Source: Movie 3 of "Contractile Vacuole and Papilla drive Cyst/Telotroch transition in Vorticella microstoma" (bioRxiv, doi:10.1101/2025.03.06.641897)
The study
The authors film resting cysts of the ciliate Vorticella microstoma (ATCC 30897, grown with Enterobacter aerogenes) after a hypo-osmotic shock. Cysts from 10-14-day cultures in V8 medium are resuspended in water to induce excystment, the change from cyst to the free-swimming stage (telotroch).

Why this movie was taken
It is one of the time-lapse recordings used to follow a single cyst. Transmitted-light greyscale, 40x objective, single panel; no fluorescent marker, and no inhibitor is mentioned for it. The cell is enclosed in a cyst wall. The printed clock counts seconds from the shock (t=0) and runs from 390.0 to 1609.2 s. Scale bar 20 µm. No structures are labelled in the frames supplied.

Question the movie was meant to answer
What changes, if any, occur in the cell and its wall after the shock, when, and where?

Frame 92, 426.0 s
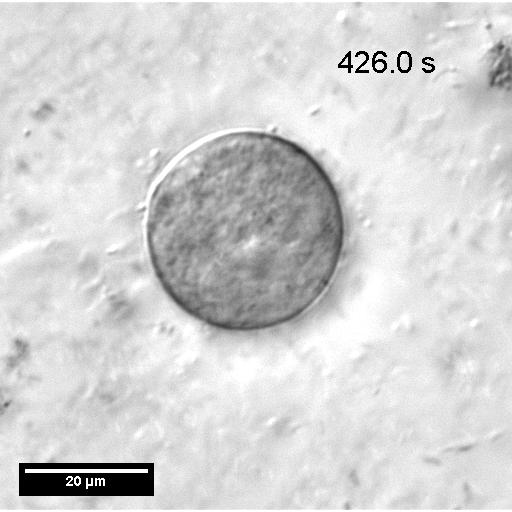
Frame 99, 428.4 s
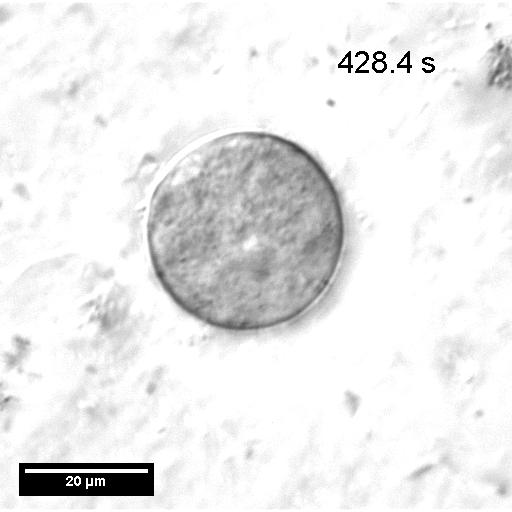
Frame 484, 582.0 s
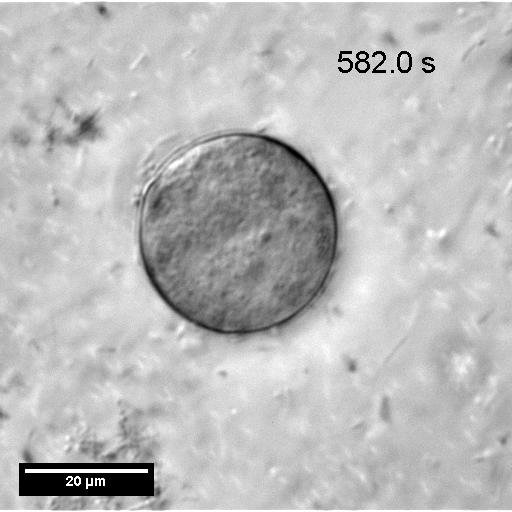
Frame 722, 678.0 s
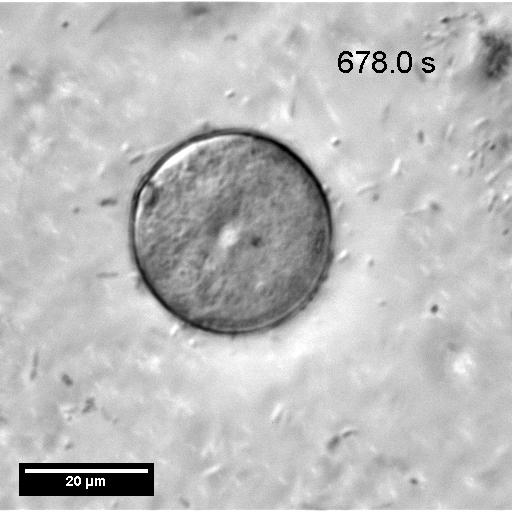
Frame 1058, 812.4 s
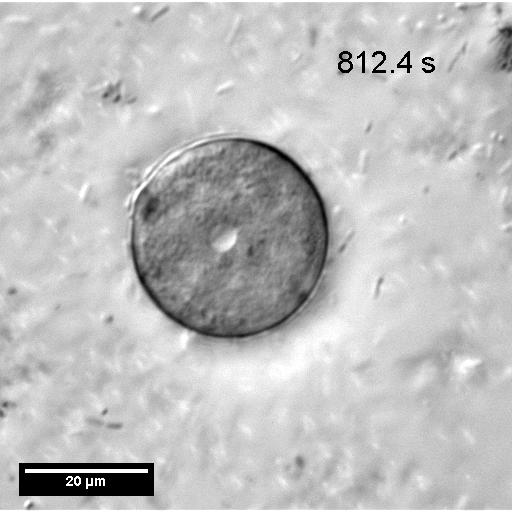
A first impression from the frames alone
A granular patch marks the future exit sector long before the wall opens. Frames: a small darker, granular patch sits against the margin opposite the flattened arc at about 424, 460, 496, 529, 582, 678, 942-1016 and 1052-1086 s. It holds its place while other granules are reshuffled. The bulge (from about 1480 s) and the opening later span this same sector, and the flattened arc shows that the cyst did not turn in between. The notes record the patch but never link it to the exit. Inference: it could be a cortical specialisation facing a preset weak site, such as secretory granules or enzyme stores, or the scopula (the old stalk end) with its seal in the wall. A predetermined exit would explain why the wall fails in one place and stays stiff elsewhere. The patch fades in later focal planes, so its persistence up to opening is not shown.

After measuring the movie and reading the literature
Still granular spot near exit, not shown predictive
In one Vorticella cyst a small dark granular spot sat under the wall for about 15 minutes in the sector through which the cell later escaped, but similar spots sit elsewhere on the rim, it is lost from view before the exit opens, and the two other movies show no matching spot at their exits.

A resting Vorticella cyst is a ball of cytoplasm in a stiff wall. About 25 minutes after the shock this one bulged and left through its right-hand side. The first reader saw a granular patch there long before and asked whether the exit is pre-marked. The tests that claim needs came out against it: a patch at the exit appears in 1 of 3 movies, other spots exist in the same cell, and the patch cannot be followed to the opening.

What is seen is real. With the cyst re-centred in every frame, a dark granular spot just under the wall stays between 1 and 12 degrees from 390 to 1305 s. The bulge appears near 1490 s, centred at -2 to -5 degrees and spanning about -30 to +30. The patch therefore lies inside the future exit. It is lost at a focus step at 1312 s and is not recognisable in the bulge.

It is not special on this rim. Other dark spots last near -158, 159, -60 and 120 degrees; one is much stronger, and two exceed the patch in some periods. Texture at the patch lasts no longer than at several other sites. Two or three random spots in the half facing away from the papilla would put one in a 60-degree exit sector 56-70% of the time, though within 9 degrees of its centre only 19-27%.

In Movie 1 the bulge peaks near 45 degrees. The same measure finds comparable spots at 128 and -22 degrees but almost nothing at the exit. A strand that looks like the stalk stays on the wall far from that exit, which argues against the stalk seal as the weak site. In Movie 2 a lasting notch about 185 degrees from the papilla lies nearly 50 degrees from the bulge centre. These are imperfect controls: Movie 1 starts late and Movie 2 has different contrast.

The paper already reports the firm part: protrusions at obtuse angles from the papilla (n=16) and beta-actin on that margin just before release (Fig 6). Supplementary Fig 1 marks exits in intact cysts. The published version says the same; a review describes preformed pores in other ciliates. No figure or passage I read mentions this patch.

My reading is a stationary cluster of granules that lies in the permitted half by coincidence (about 65%). A true basal-pole specialisation (15%) or a nuclear lobe (15%) remain possible; composition and cause are untested. Focal stacks from shock to release with actin and nuclear labels would decide: patch and exit angles should agree, cell by cell, more tightly than the papilla predicts.

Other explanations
1. Basal-pole cortical specialisation (actin site, or aboral ciliary/scopula primordium) that prefigures the exit: about 15%. For: beta-actin at the margin facing away from the papilla just before release in a fixed cyst (Fig 6G); basal tubulin spot in a telotroch (Fig 1H). Against: 1 of 3 movies; no label; seen about 1,100 s before the bulge but not in the last 180 s.
2. Lobe of the macronucleus or another inclusion near the focal plane: about 15%. For: nuclei look like granular discs and one lies in the bulge in Movie 1; a nuclear lobe lies in the protrusion in Fig 6I. Against: the patch is thin, rim-hugging and nearly fixed.
3. Old stalk seal in the wall as weak spot: about 3%. Against: in Movie 1 a strand that looks like the stalk stays on the empty wall near 180 deg, about 135 deg from the exit. That it is the stalk is inferred, and it is one cell.
4. Focus, shading or drift artefact: about 2%. Re-centring, shading removal and three radial bands keep it at 3-5 deg.

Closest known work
Nearest: PMC13731103 (opened by keyword passages), published version of the same study. Same: exit in the half-circle facing away from the papilla; second pole with actin accumulation. Differs, and left as new: only the existence of one unlabelled granular patch in one cell hundreds of seconds before the bulge.
PMC8891572 (opened by keyword passages): review. Same idea: some ciliates leave by a preformed emergence pore with plug or operculum (Bursaria), others rupture at an uncertain position. Differs: no Vorticella patch in the passages read.
PMC4070682 (not opened; abstract): Colpoda wall ruptures by pressure from an expanding vacuole; no pre-marked site in the abstract.

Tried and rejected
Tests the claim needs: (a) same patch at the exit in other cells: run in 2 movies, came out against; (b) other angles bare: run, came out against; (c) patch followed to opening: run, fails after 1312 s; (d) z-stacks, labels or EM in many cysts: cannot be run here.
Method notes: threshold centring was biased by the bright upper-left arc; replaced by rim fit. Peaks at 61-67 deg at 1475 and 1510 s were edge-detection errors. Movie 2 radial deviations near 30-36 deg before frame 5161, and the 5181-5261 centroids, jump with notch and edge, so the bulge angle rests on frames 5281-5301 and the pictures. The Movie 2 notch-papilla correlation (0.82) partly reflects shared rim-fit errors. Two rim dots near +/-10 deg at 1440 s appear after a focus change and were not pursued. Five literature searches gave no report of a pre-exit granular patch.

